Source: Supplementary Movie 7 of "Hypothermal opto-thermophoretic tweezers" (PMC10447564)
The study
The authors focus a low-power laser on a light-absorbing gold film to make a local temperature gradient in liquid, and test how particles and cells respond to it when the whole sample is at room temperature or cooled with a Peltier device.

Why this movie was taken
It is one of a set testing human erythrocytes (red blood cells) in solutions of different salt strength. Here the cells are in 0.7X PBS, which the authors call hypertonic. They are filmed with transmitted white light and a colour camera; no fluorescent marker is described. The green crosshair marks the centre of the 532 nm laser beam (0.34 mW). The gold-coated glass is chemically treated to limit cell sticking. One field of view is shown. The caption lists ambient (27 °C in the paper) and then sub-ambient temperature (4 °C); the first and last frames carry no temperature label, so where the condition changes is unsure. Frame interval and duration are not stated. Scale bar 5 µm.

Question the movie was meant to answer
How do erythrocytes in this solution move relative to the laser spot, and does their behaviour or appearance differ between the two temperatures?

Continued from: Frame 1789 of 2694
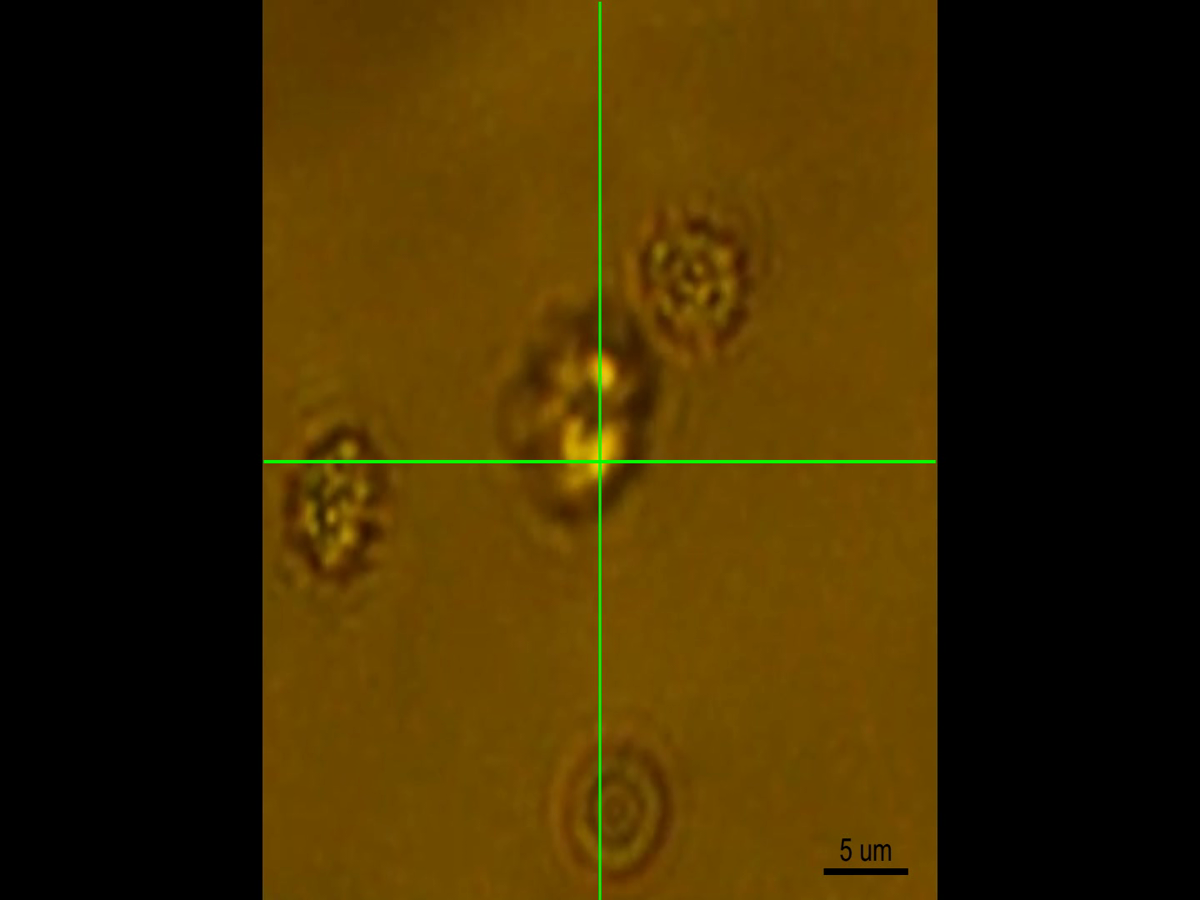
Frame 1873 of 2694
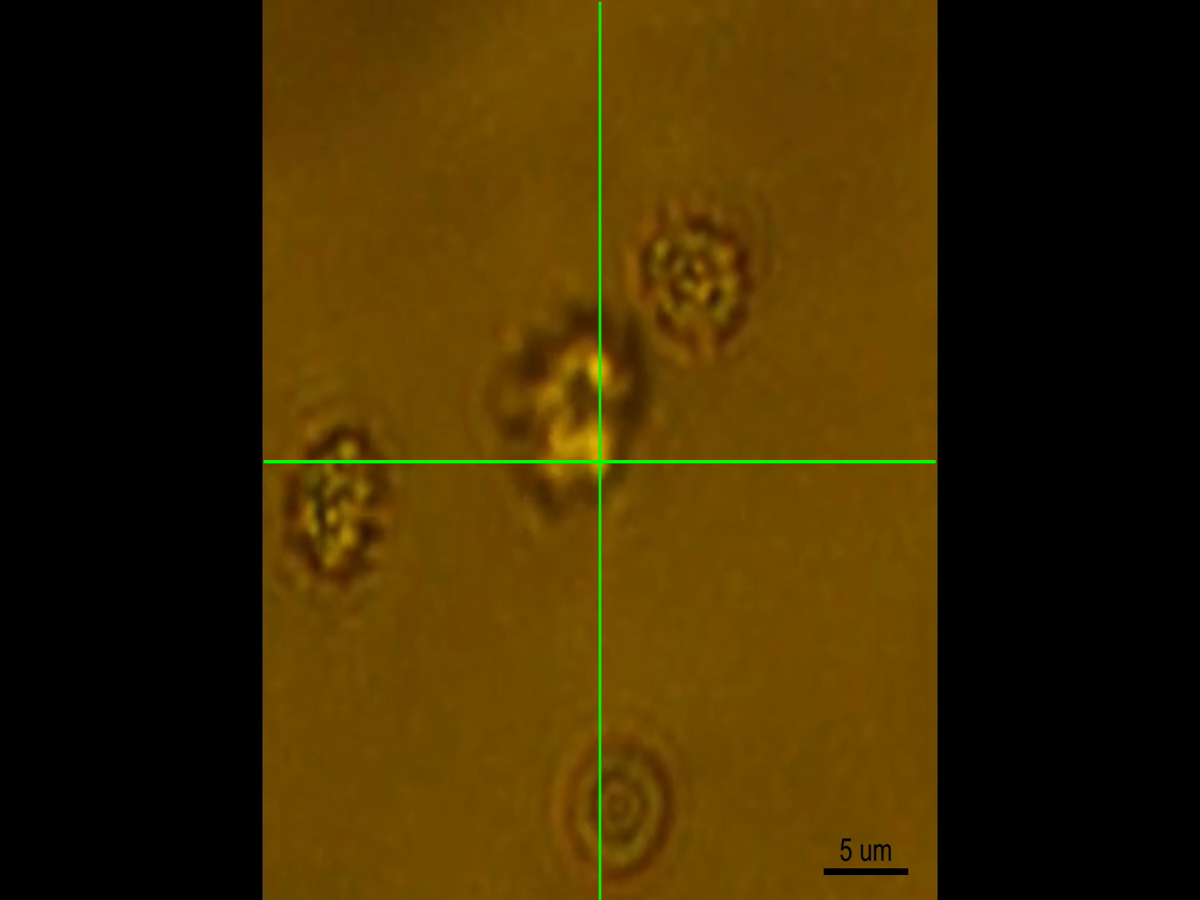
The crenated erythrocyte is loosening its overlap with the warm spot, backing off by about 0.5 µm, mostly sideways, until the beam crosses only its lower margin near the rim. It holds still at first. A quick small roll then links its upper and lower bright lobes into a ring around a dark centre, and slower drift follows. A slip this small and gradual fits Brownian wandering in a weak sideways confinement. The direction agrees with the authors' "Repulsion" at 27 °C, but half a micrometre is too little to show it.

The scallops of the rim show more clearly, yet the cell as a whole stays as coarse and thick-edged as before while the neighbours' focus stays the same. It has probably tilted without coming back down. The visible spicules again argue that its larger outline was not swelling: a stiff spectrin skeleton has held them throughout.

The other three cells essentially keep their places and shapes, and none lyses.

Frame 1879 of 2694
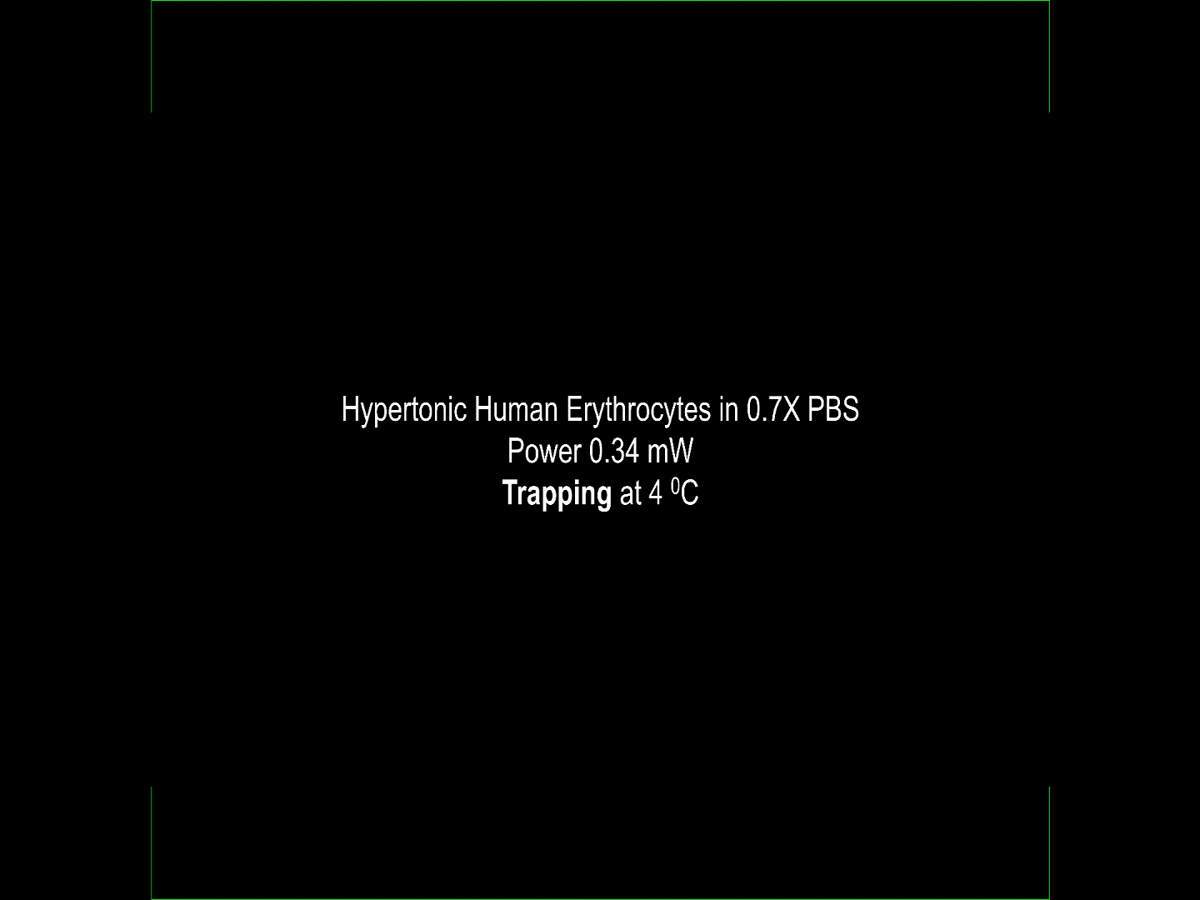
The erythrocytes show no new response here: the crenated cell is still overlapping the beam with its lower margin when the recording gives way to a title card reading "Trapping at 4 °C" at the same 0.34 mW. Everything before it was filmed at 27 °C under the title "Repulsion". In that segment the cell was not driven sideways from the spot; it came within about 2 µm of it and blurred while its neighbours stayed sharp. If the title is right, the repulsion was mainly upward, away from the film.

"Trapping" is likewise their interpretation and remains to be tested. In many dilute aqueous solutes the Soret coefficient is low, and often negative, at low temperature, so drift turns toward the warm side (PMC7077373). Water near 4 °C also expands little on heating, which should weaken buoyant convection, while its higher viscosity should slow rolling and Brownian wandering. A trapped cell should therefore approach the spot, stay close to its centre and keep the same focus as its neighbours; stillness alone could be viscosity or adhesion.

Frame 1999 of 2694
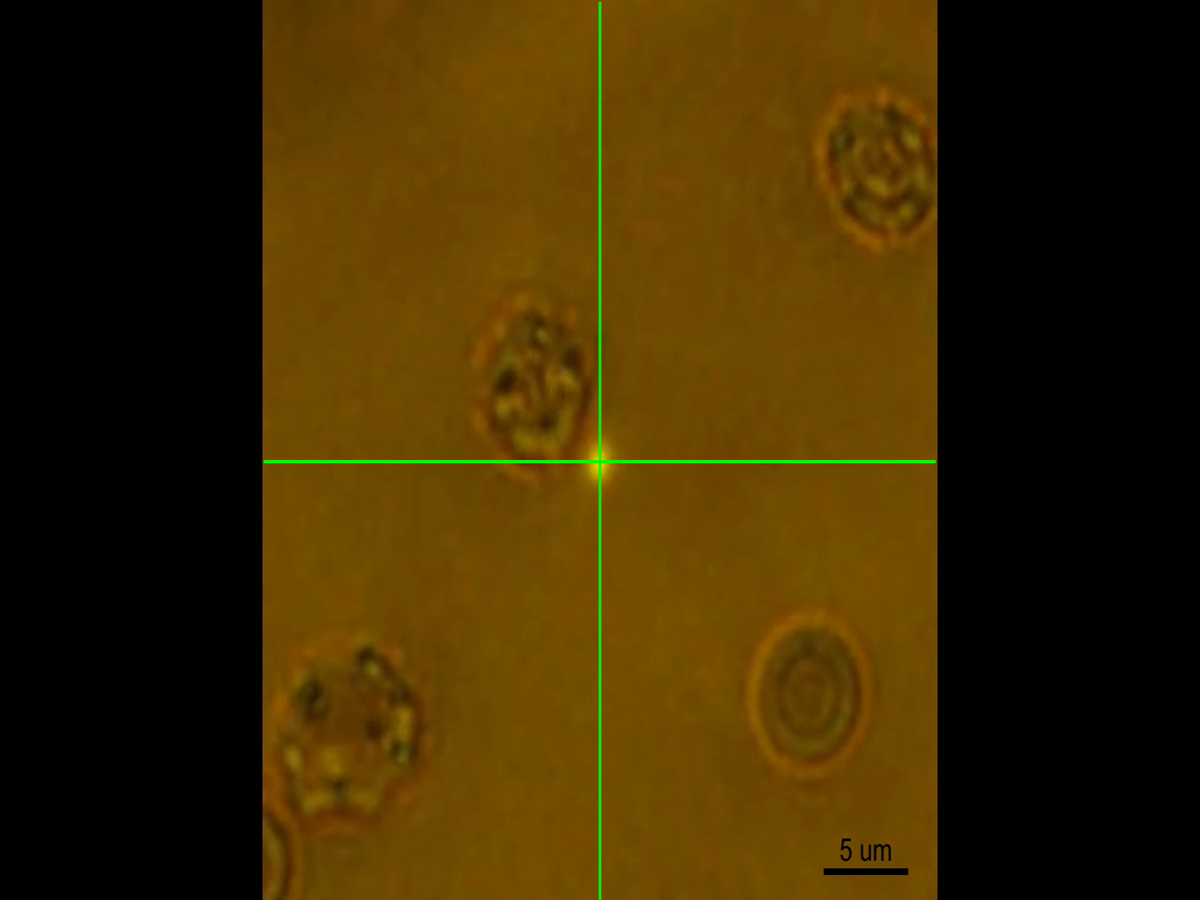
The 4 °C recording opens with a crenated erythrocyte beside the warm spot, its nearest rim within about 1 µm of the beam centre and its body several micrometres off. The glow shows the laser is on, but one view cannot tell whether the cell has been drawn in, is being held, or simply started there, so "trapping" is still untested.

The cells show the same mix as at ambient temperature: three bumpy echinocytes and one smooth, ringed cell, with part of another at the field's edge. Their arrangement differs, so I cannot follow individual cells across the switch. The lower-left echinocyte has lobes gathered around a clearer middle, perhaps a tilted or cupped face. None looks like a pale ghost, so there is no sign of lysis in the cold.

Cooling has therefore not produced one common shape. Water is nearly twice as viscous at 4 °C as at 27 °C, so any approach should be slower for a given force.

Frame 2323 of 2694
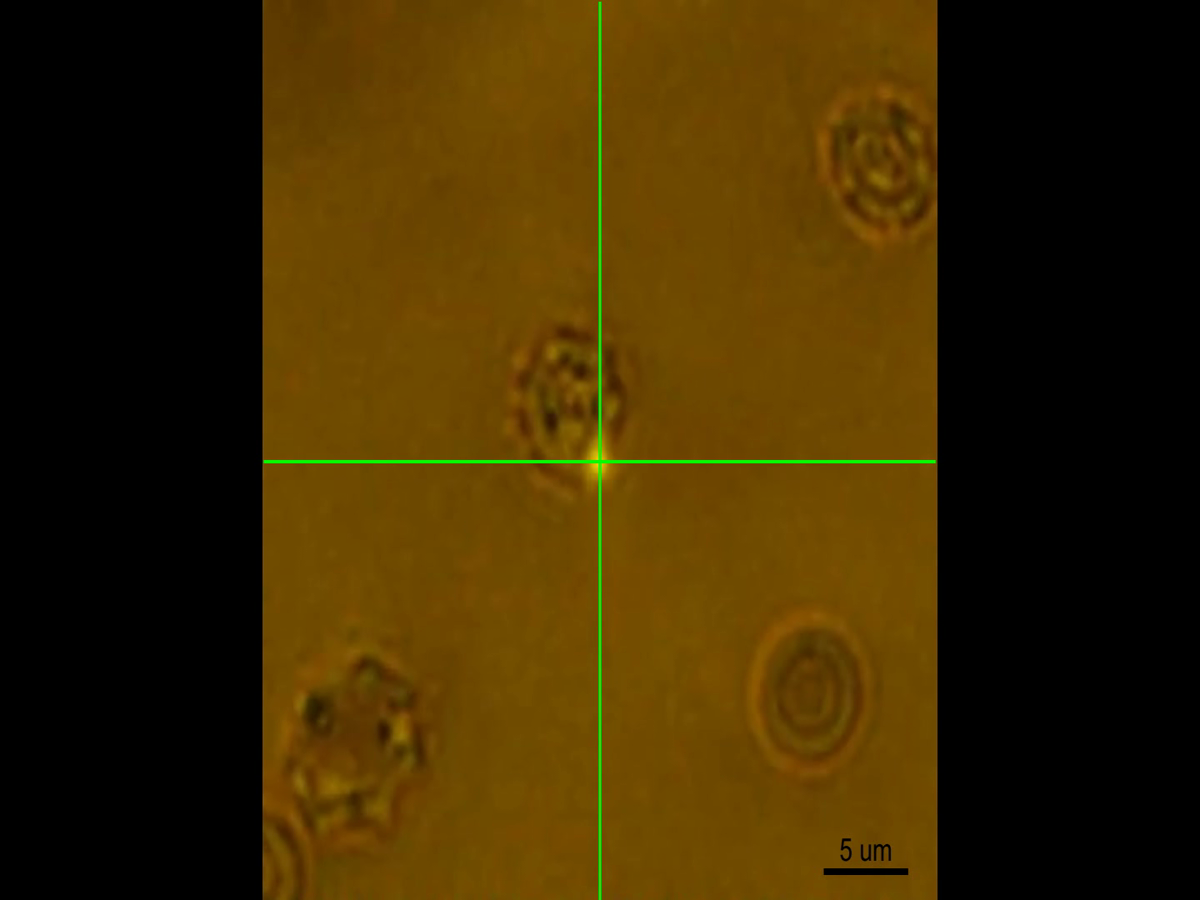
At 4 °C the crenated erythrocyte beside the laser moves toward the warm spot, the first movement that supports the authors' "trapping" label. It barely moves at first, then approaches in small steps with a slight retreat, and covers most of the distance late. Its body travels about 2 µm, and its lower margin now overlaps the beam.

It also rolls. Its bumps rearrange and its outline becomes more compact, with a scalloped rim, while the smooth cell's focus stays the same. A stiff echinocyte showing another side explains this better than water loss.

The sideways approach resembles the one at 27 °C, but here the cell stays as sharp as its neighbours as it nears the beam, whereas the warmer cell coarsened and blurred. The cold cell is therefore probably not being lifted from the film. Thermo-osmotic slip along the glycocalyx could draw it in, with possible optical help once membrane meets the beam. Chance is not excluded: the lower-left echinocyte shifts about 0.5 µm away from the laser, and the cell at the field's edge moves a little under 1 µm inward, so cooled cells still wander. Staying at the spot remains to be shown.

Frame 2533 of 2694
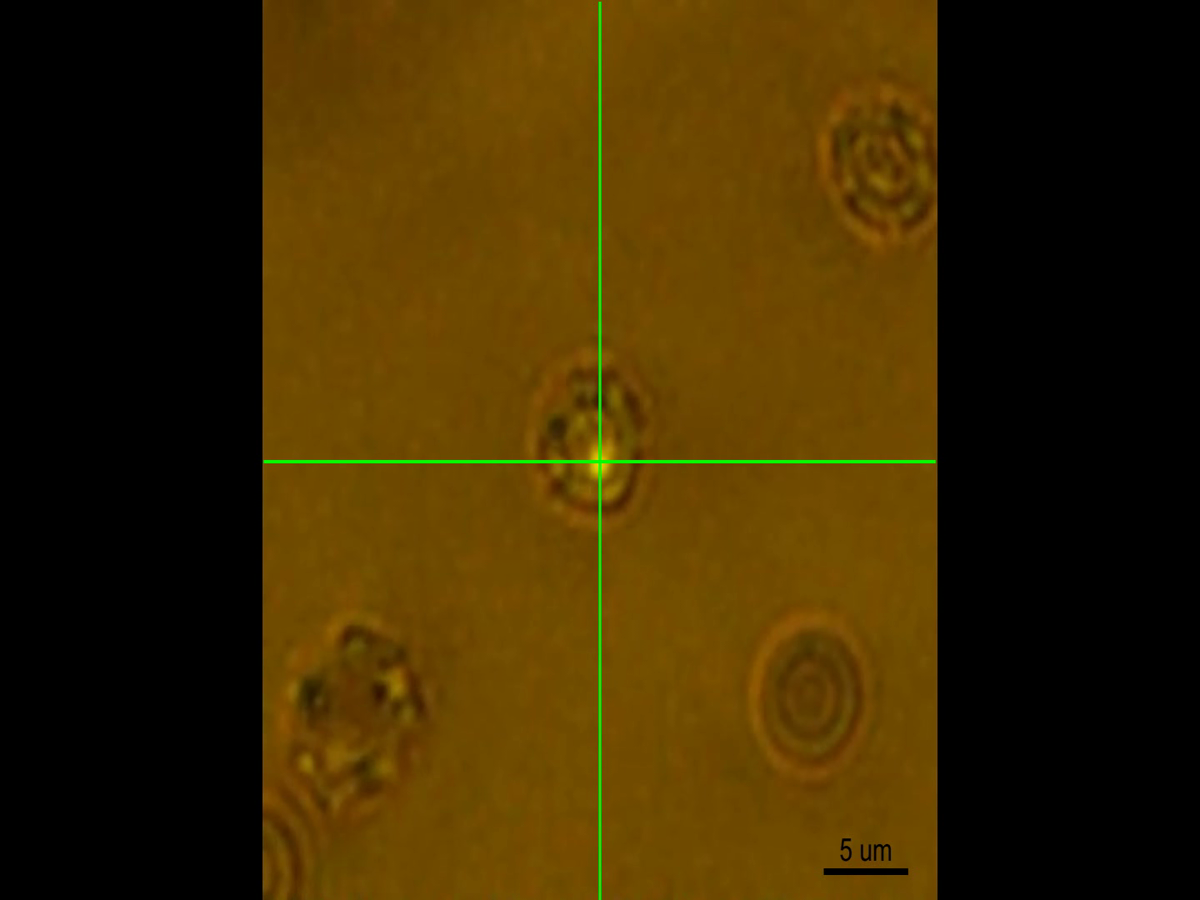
At 4 °C the crenated erythrocyte continues onto the warm spot and begins to stay there, which adds to the support for the "trapping" label. Its body advances about 2 µm, fastest mid-interval, then slows and nearly stops with the beam well inside its outline and its centre only about 1 µm off. That is closer centring than the cell at 27 °C reached, and this one remains as sharp as its neighbours directly over the heat. A cell held against the film rather than lifted from it should look like this, as expected if cooling turns thermo-osmosis toward the warm side. Higher viscosity, weaker convection, optical trapping under the cell or adhesion could also contribute, and this is one cell per temperature.

The cell rolls as it arrives, its lobes regrouping and its scalloped rim looking smoother while the smooth cell and upper echinocyte stay unchanged, so tilt explains this better than swelling. The glow spreads within it, probably through lensing by the cell.

The lower-left echinocyte creeps about 1.3 µm upfield, partly toward the laser. Reversing its earlier retreat, this fits wandering or weak local flow; long-range attraction is unproven.

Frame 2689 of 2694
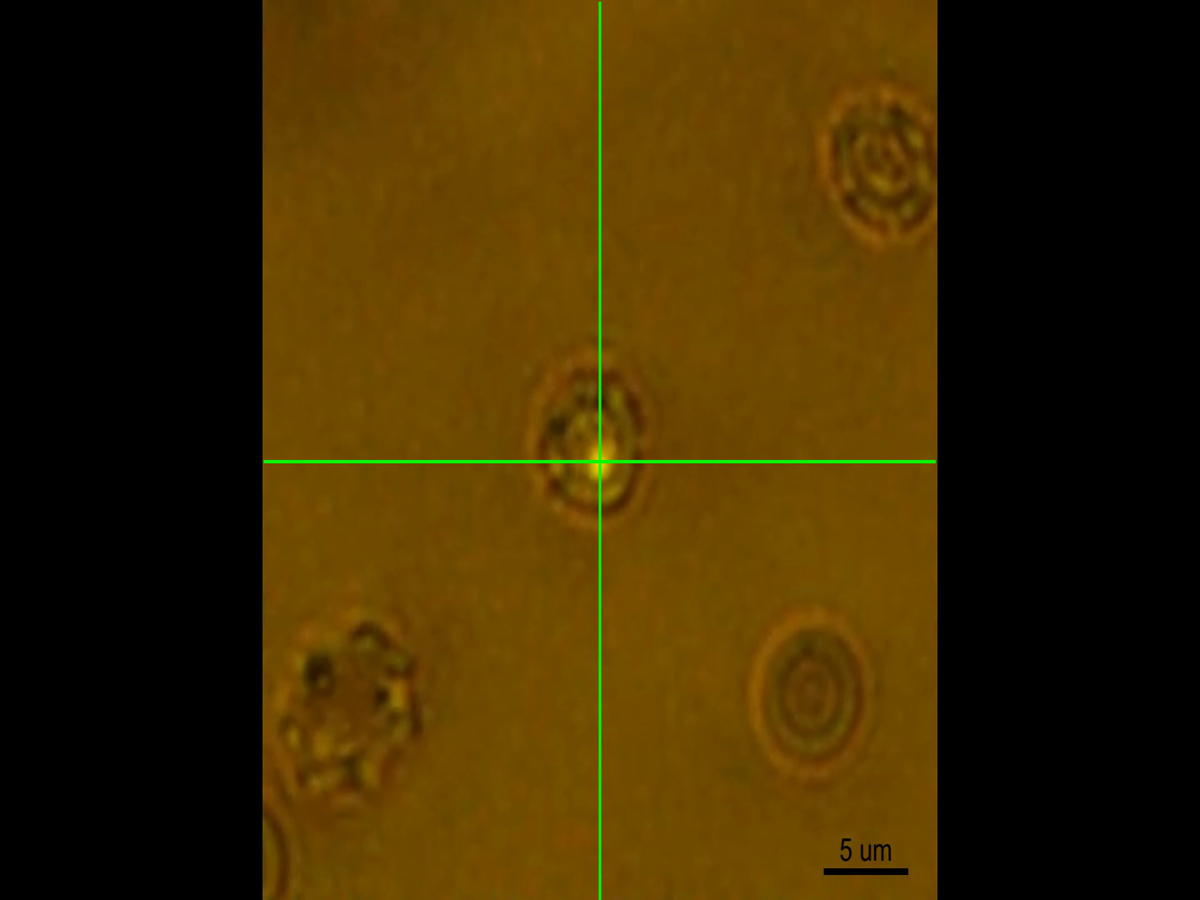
At 4 °C the crenated erythrocyte is now held at the warm spot. It makes no measurable progress, its lobes keep the same arrangement, its centre stays about 1 µm from the beam, and it remains as sharp as its neighbours. This persistence supports the authors' "trapping" label more strongly than the approach alone. It contrasts with the cell at 27 °C, which jostled and rolled about 2 µm off-centre and blurred there as if raised from the film.

A warm-directed thermo-osmotic pull, perhaps with optical help, could confine it. Yet a purely central pull would not by itself stop rotation, so contact with the cold glass or gold may also be holding it. Turning the laser off would separate these, but that is not shown at 4 °C.

Viscosity alone is not enough to stop cells here: the lower-left echinocyte rolls slightly, its outer lobe shifting about 1 µm while the opposite side barely moves, and the cell at the field's edge drifts outward by a little under 1 µm. Neither approaches the spot appreciably, so attraction appears short-ranged. The smooth cell and upper echinocyte stay still, and none lyses.

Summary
Erythrocytes have no motor of their own, so cells beside the heated gold move by thermophoresis (thermo-osmotic slip along their surface), local flow, optical force or Brownian motion. Their spectrin-backed membrane keeps its shape as they roll. The first segment is titled "Repulsion at 27 °C". There a crenated cell slid 2–3 µm toward the spot (frames 121–445), then tumbled at its edge. The laser went off between 1011 and 1016 and came back by about 1190; in the dark the cell backed off a little over 1 µm and still rolled. It came in again by 1417 and stayed about 2 µm off-centre, while its outline thickened and blurred and its neighbours stayed sharp, so it was probably lifted from the film. A card just before 1881 introduces "Trapping at 4 °C" and different cells. There a crenated cell moved about 2 µm toward the spot (1999–2323), advanced 2 µm more by 2533, and stayed with its centre about 1 µm from the beam through 2689, as sharp as its neighbours. Most neighbours held still, although some cold ones wandered by about 1 µm. Changes in focus explain the shared contrast shifts, and no lysis was seen.

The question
Partly. Sideways, the nearest cell moved toward the laser at both temperatures, so this movie does not show the plain sideways repulsion seen in the authors' 0.3X movie, where a cell at 27 °C moves about 5 µm off the beam. The difference is in focus and holding. At 27 °C the cell blurred progressively with the laser on, as the authors' "repelled" 2.66 µm bead does, which fits being pushed up from the film. At 4 °C it stayed sharp, centred more closely and stopped turning. This fits the labels, but height was not measured, there is one cell per temperature, no time scale and no laser-off test at 4 °C. The power was the same, so optical force alone is an unlikely cause of the difference; weaker convection, higher viscosity and adhesion in the cold remain alternatives. Appearance otherwise did not clearly differ: both segments contain crenated and smooth cells, without lysis. Because the cells differ, cooling's effect on an individual cell's shape cannot be judged.

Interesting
First, the repulsion at 27 °C may be mostly vertical, with sideways inflow or light keeping the cell near the beam. I am moderately sure that its height changed, because only this cell blurred, but tilt contributes and the cause is open. Record focus stacks or holograms with the laser on and off, with tracer beads showing flow.

Second, the cell rolled while the laser was off, so tumbling need not be heat-driven. I am fairly sure of this, since the glow vanished in a single step with nothing else changing. Repeated on–off cycles at both temperatures would compare rotation, height and sideways drift.

Third, most cells here are crenated and the smooth one is about 6 µm across, whereas the authors' 0.5X cells are smoother and about 8 µm, which supports osmotic shrinkage. Yet a smooth cell shares the solution in both segments, so salt is not the whole story; cell age, ATP or contact with glass could contribute. Measure osmolality and image cells in 3D on coated and uncoated glass, with and without ATP restoration.

